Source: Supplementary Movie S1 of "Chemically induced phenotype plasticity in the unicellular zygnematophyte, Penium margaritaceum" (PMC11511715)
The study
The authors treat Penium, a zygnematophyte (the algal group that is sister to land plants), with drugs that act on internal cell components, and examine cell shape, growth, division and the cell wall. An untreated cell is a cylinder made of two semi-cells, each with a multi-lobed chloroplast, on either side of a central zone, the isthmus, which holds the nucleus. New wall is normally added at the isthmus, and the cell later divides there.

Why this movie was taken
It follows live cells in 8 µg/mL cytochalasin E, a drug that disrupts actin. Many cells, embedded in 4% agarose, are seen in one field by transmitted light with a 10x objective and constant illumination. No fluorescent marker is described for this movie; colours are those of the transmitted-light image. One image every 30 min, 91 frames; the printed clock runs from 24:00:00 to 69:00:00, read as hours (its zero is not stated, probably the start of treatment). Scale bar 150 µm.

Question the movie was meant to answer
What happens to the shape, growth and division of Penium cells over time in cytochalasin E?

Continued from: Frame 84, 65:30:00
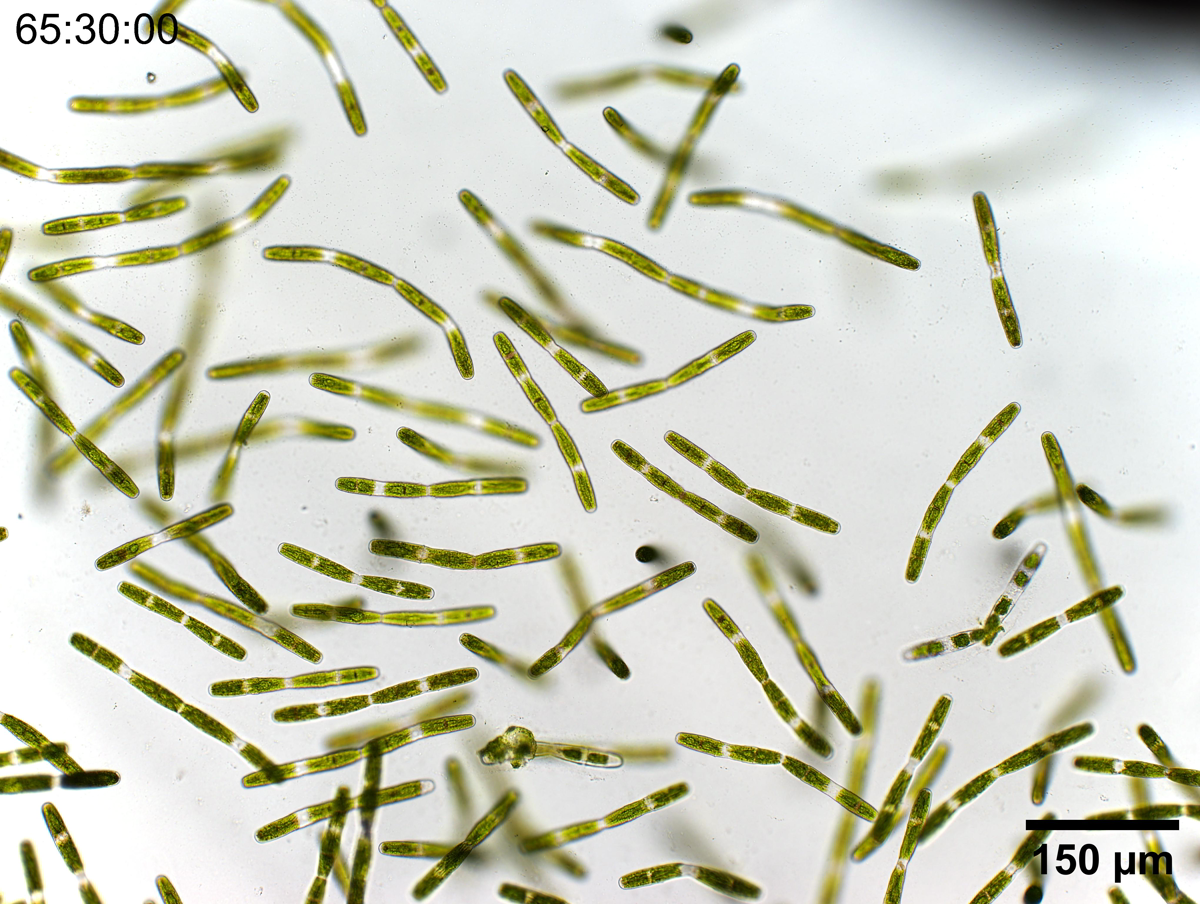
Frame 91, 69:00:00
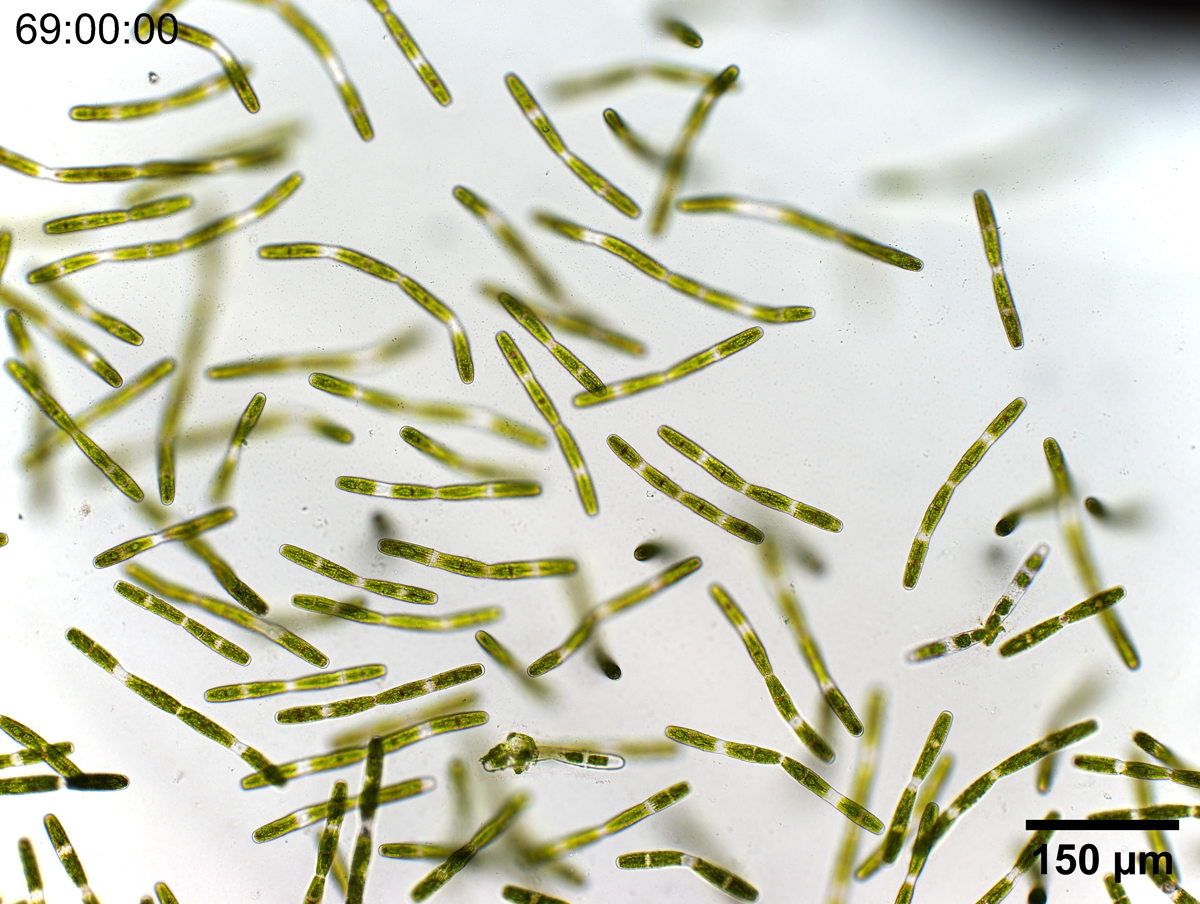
The living pairs go on growing as joined chains to the end of the movie, with the new wall probably added at each daughter's own isthmus. One waisted pair extends to about 220 µm and another from about 255 to 270 µm, at nearly constant width and with their mid-half bands still open. Most in-focus cells now consist of two lengths joined at a narrow waist. The narrowing could be daughters shaping new inner poles, but I see no clean separation.

The two burst pairs do not recover. Their chloroplast fragments stay scattered in emptied walls, and no further cell clearly bursts. Some short cells still shift or tip, so motility probably persists.

In this field, growth in cytochalasin E stays axial and chloroplasts still rearrange as for division, but daughters stay joined. The authors call these chains quasi-filaments and attribute them to inhibited cytokinesis. Other work supports an actin cause: cytochalasin B and latrunculin B also give filamentous Penium that keep expanding [PMC7289721]. In the authors' washout movie, cells in the same 4% agarose and under the same lamp do separate, so firm gel alone does not prevent release. This movie itself has no untreated control or actin label, and cannot show whether the missing step is cross-wall completion or splitting.

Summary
Each *Penium* cell is a turgid cylinder, known from other work to lengthen by adding wall at its isthmus. At 24 h in the cytochalasin E movie, cells are mostly straight rods. They extend at nearly constant width, and at different times each long cell switches growth zones: its clear isthmus stops widening and refills or narrows to a waist, while a pale band opens midway along each half. The first do this at about 28-33 h, others at 45-46 h and one at 54-57 h. The bands are probably daughter isthmuses, because they widen and the chloroplast on either side moves apart as the joined pairs lengthen. One cell goes from about 165 µm at 24 h to a joined pair of about 290 µm late in the movie. Meanwhile, cells bend at waists or pale zones, increasingly from 33 h. Two joined pairs burst, at 61:30 and 63 h, the first visibly at its waist; the rest mostly keep growing. I see no clean daughter separation.

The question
Cells keep elongating as near-constant-width cylinders without isthmus swelling, so growth continues and stays axial. Shape changes mainly by bending and waisting, which turn rods into kinked or curved chains. Division begins but is not finished visibly: each half gains its own growth zone, and pairs stay joined for a day or more. The authors call these quasi-filaments and attribute them to inhibited cytokinesis. Other work fits: two other actin drugs give filamentous *Penium* that still expand and secrete [PMC7289721], whereas microtubule loss swells the isthmus [PMC3904706]. The authors' washout movie argues against agarose or lighting as the sole cause, since cells in the same gel and under the same lamp come apart after the drug is removed. This movie alone has no untreated control, actin label or view of the first 24 h, and it does not resolve nuclei or most septa.

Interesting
1. Pairs start a new round of growth while still joined, as in a short filament, so the growth cycle does not seem to wait for daughters to part. I am confident of the bands, growth and attachment. Whether cytokinesis is complete is less clear: one cell shows a thin line across its isthmus at 45:30-46 h and later two rounded facing ends, but most waists show no septum. In both bursts the two halves died within one frame interval, which suggests shared cytoplasm or one break opening both. Membrane and cellulose stains, or a dye passed between halves, would tell.

2. Bends appear at waists and pale zones, while chloroplast-filled arms look straighter, and one bent waist is where a pair burst. Young wall may be softer, or secretion uneven around the isthmus. The location is fairly clear, the cause a guess. Pulse-labelling pectin with antibody and comparing untreated cells in soft and firm gel would separate growth from mechanics.

3. Attached sisters can differ. In one pair a pale band opens in one half by 31:30, becomes broad and persists to 69 h, while the other half shows no comparable gap. Inherited wall or nuclear timing might set each daughter's growth. My confidence is moderate, since focus and cell rotation can hide bands. Tracking both halves in 3D with a nuclear label, with and without drug, would test it.

